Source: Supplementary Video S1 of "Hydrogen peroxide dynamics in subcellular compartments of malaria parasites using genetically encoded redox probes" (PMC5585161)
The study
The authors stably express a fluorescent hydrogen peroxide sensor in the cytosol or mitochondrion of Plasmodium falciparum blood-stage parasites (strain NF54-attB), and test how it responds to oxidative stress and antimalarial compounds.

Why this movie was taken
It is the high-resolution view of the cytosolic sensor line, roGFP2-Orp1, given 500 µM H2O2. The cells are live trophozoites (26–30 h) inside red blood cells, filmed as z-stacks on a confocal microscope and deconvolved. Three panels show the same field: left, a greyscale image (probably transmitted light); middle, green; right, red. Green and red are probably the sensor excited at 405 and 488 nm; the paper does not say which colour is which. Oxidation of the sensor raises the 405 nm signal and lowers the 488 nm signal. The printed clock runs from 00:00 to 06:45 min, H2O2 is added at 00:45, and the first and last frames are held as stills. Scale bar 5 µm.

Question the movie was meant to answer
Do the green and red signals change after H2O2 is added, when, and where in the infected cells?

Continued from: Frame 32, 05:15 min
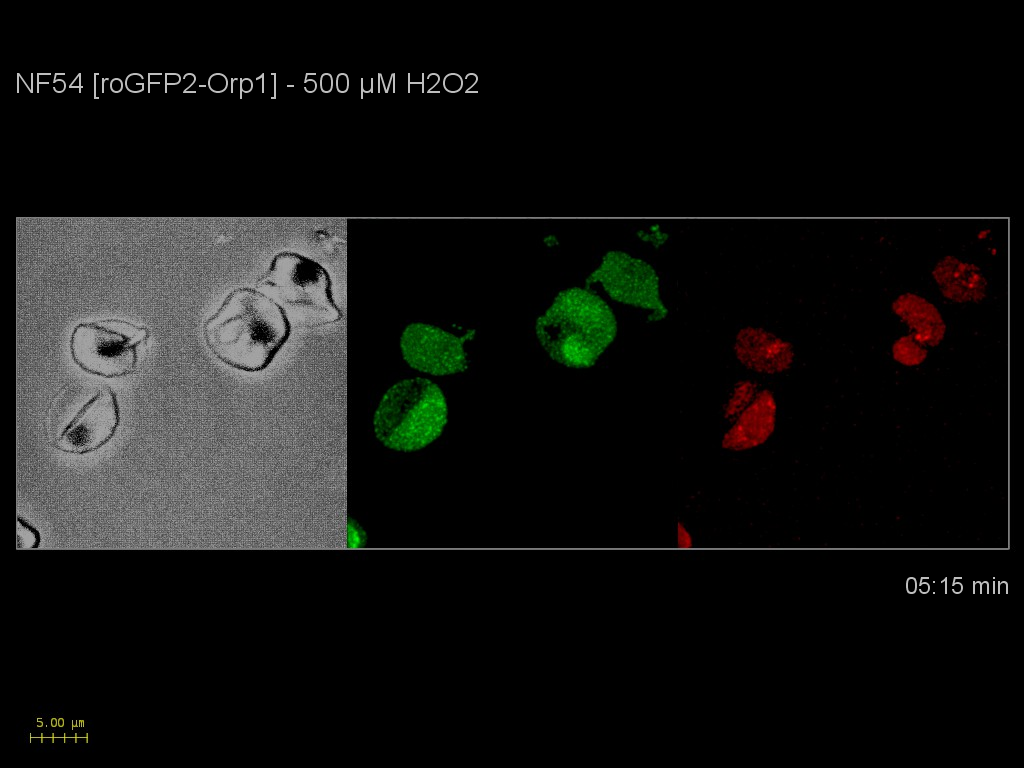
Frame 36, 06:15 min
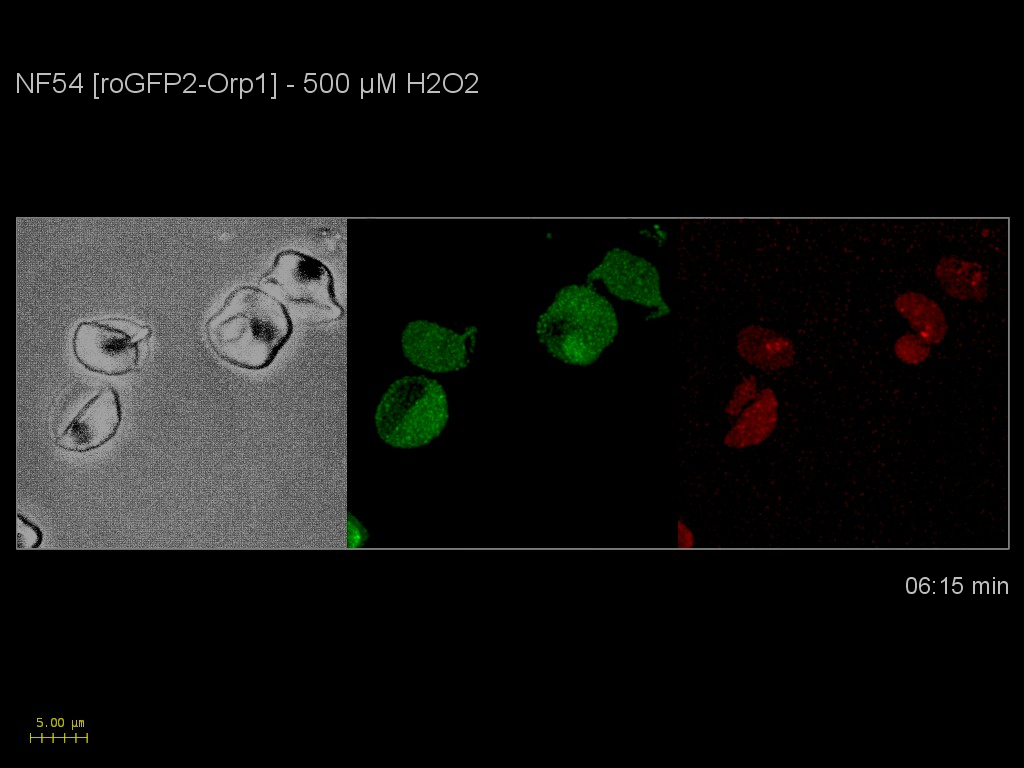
The host red cells keep gaining signal about 5.5 min into peroxide, with no slowing. Relative to their parasites, the host beside the lower-left parasite has risen from a third to about 40% since 05:15, and the host around the two-lobed parasite from 35 to 48%. The rate, 7 to 13% of parasite brightness per minute, matches that of the previous minute. The remaining pocket is less dark and the brighter lobe stands out less from its host, as leaking sensor would produce, though haem breakdown products could still contribute. The right panel still shows distinct lobes and a dark host, and host outlines and pigment persist, so these cells have not lysed.

The parasites may be losing right-panel signal, but oxidation is not established. From 05:45 right-panel background specks multiply while the parasites do not brighten, so the sensor signal has probably fallen relative to noise. Loss of 488 nm signal through oxidation and bleaching would both do this. At 06:15 the middle-panel signal of all four parasites drops by the same fraction, about 28%, in one frame; that is a frame-wide change, not a response of the cells.

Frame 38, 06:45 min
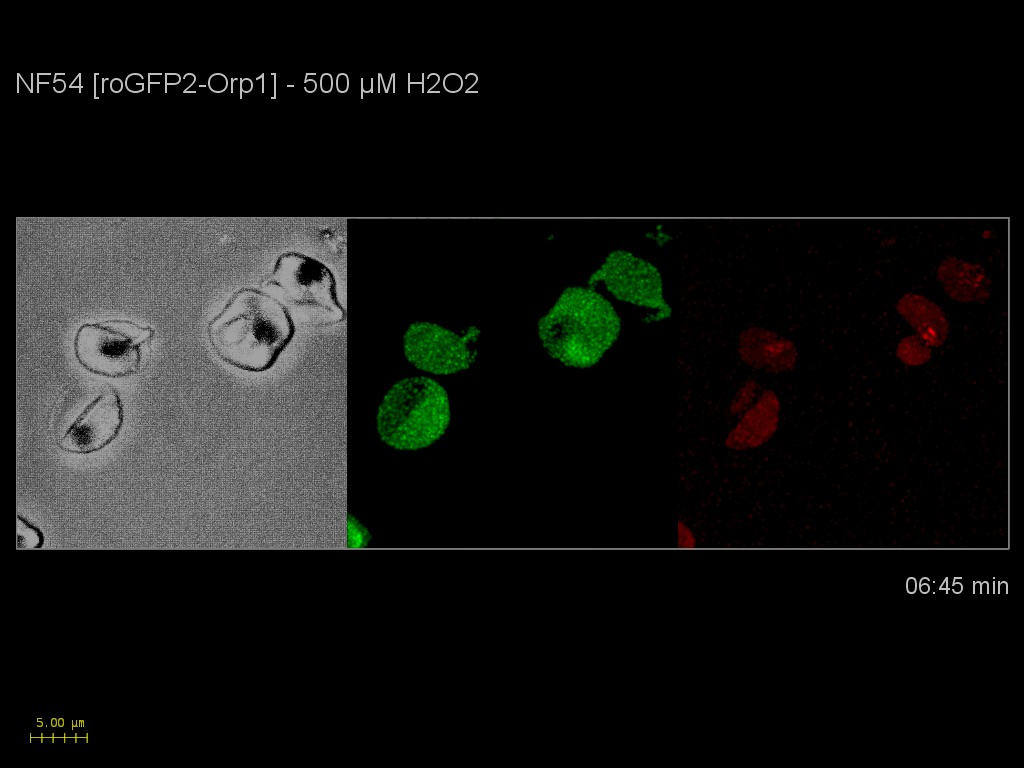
Six minutes into peroxide, the host red cells are still filling. Middle-panel signal beside the lower-left parasite has reached about 45% of the parasite's own brightness, from 40% at 06:15, and around the two-lobed parasite about 51%, from 48%. Slow leakage of sensor from parasite to host fits this best, with haem breakdown products as a possible addition; the nearly dark host in the right panel keeps the source unresolved.

The parasites' cytosol is not shown decisively to be oxidised. From 06:15 all parasites brighten together in the middle panel and end dimmer in the right, but such shared swings occurred throughout. A comparison between cells is safer. The infected cell cut off at the field corner was fainter than the uppermost parasite in the middle panel before peroxide and is now about 1.5 times as bright, while their right-panel balance is nearly unchanged. Cells therefore differ in their response, by oxidation or by leakage.

Beside the pigment of the two-lobed parasite, the right-panel spot now stands about three times above its lobes, against 1.5 before peroxide. Either the sensor has dimmed at this excitation or the spot has brightened; it supports a haemozoin-related source distinct from the sensor. The middle-panel gaps at the pigment are almost filled. Neither host cells nor parasites have visibly burst.

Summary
These *P. falciparum* trophozoites live inside red cells, where they digest haemoglobin and depend on peroxiredoxins supplied with reducing power to keep their cytosol reduced. External peroxide must pass red-cell catalase and peroxiredoxin 2, then parasite peroxidases, before Orp1 can oxidise roGFP2.

From 00:00 to 00:45 the sensor filled the parasite bodies, left a gap at the pigment in the middle panel, and was nearly absent from host cytoplasm. At addition the cells jumped together by about 2 µm and then eased back. The pigment gaps began to fill at once, from about a fifth to a quarter of body brightness to about half by 01:30 and almost all by 06:45. From 02:00 middle-panel signal appeared in host compartments and rose steadily relative to the parasites: about 4% beside the lower-left parasite at 02:15, a quarter at 04:00 and 45% at 06:45, with a similar rise around the two-lobed parasite from about 3% to 51%. It was still rising at the end. Slow sensor leakage is the likeliest cause, since it is reported in a related line at 100 µM H2O2 and above (PMC5378400); haem breakdown may add to it. No infected cell visibly burst.

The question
The movie answers partly. Where and when are clearest in the middle panel: first at the pigment from 00:45, then in the host cells from 02:00. The right panel shows almost no host signal.

Oxidation inside the parasite cytosol is not established. Each frame seems to be scaled to its own brightest point, and the brightness of all parasites often jumped together by 15 to 40% between frames, so rises, falls and recoveries of the whole parasite cannot be read as redox change. The right panel ended weaker relative to its noise and to the pigment spots, which fits 488 nm loss through oxidation if right is 488 nm, but bleaching would look the same and no untreated control is shown. The channel assignment is open. A host signal seen almost only in the middle panel is more one-sided than the roughly fivefold range of the sensor (PMC5378400) would give for leaked sensor alone; if right were 405 nm, absorption by haemoglobin could explain it. The 405/488 ratio from unscaled images is needed.

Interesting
First, host red cells gained middle-panel signal steadily for over four minutes without lysing. Leakage would mean that peroxide makes the parasite and vacuole membranes permeable to protein; haem products fluorescing near 525 nm (PMC3937982) are the alternative. I am confident of the signal, fairly confident that leakage contributes. Treating the sensor-free parent line, measuring emission spectra, and adding DTT, which should reverse roGFP2 but not haem products, would separate these.

Second, the middle-panel gap at the food vacuole filled before the host signal appeared and did not reopen when the pigment blurred and sharpened again. The vacuole membrane may have become leaky, or its acidity, which would dim the sensor, may have fallen; the displacement at addition may have started it through focus. I am confident it filled in two parasites, unsure why. A vacuole pH dye in the same experiment would test it.

Third, two regions stay dark in the middle panel. The right-panel patch beside the lower-left parasite, present before peroxide, lies in the darkest part of its host's later middle-panel signal, and the pocket beside the two-lobed parasite lies over a pale oval visible from the start. Both are probably separate compartments or folds that the host signal does not enter. Single z-planes with membrane labels would test it.

Fourth, right-panel spots beside the pigment stood out more and more against the parasite bodies. They may be haemozoin-related or food-vacuole signal that would bias ratios; imaging the parent line with polarised light would test this.

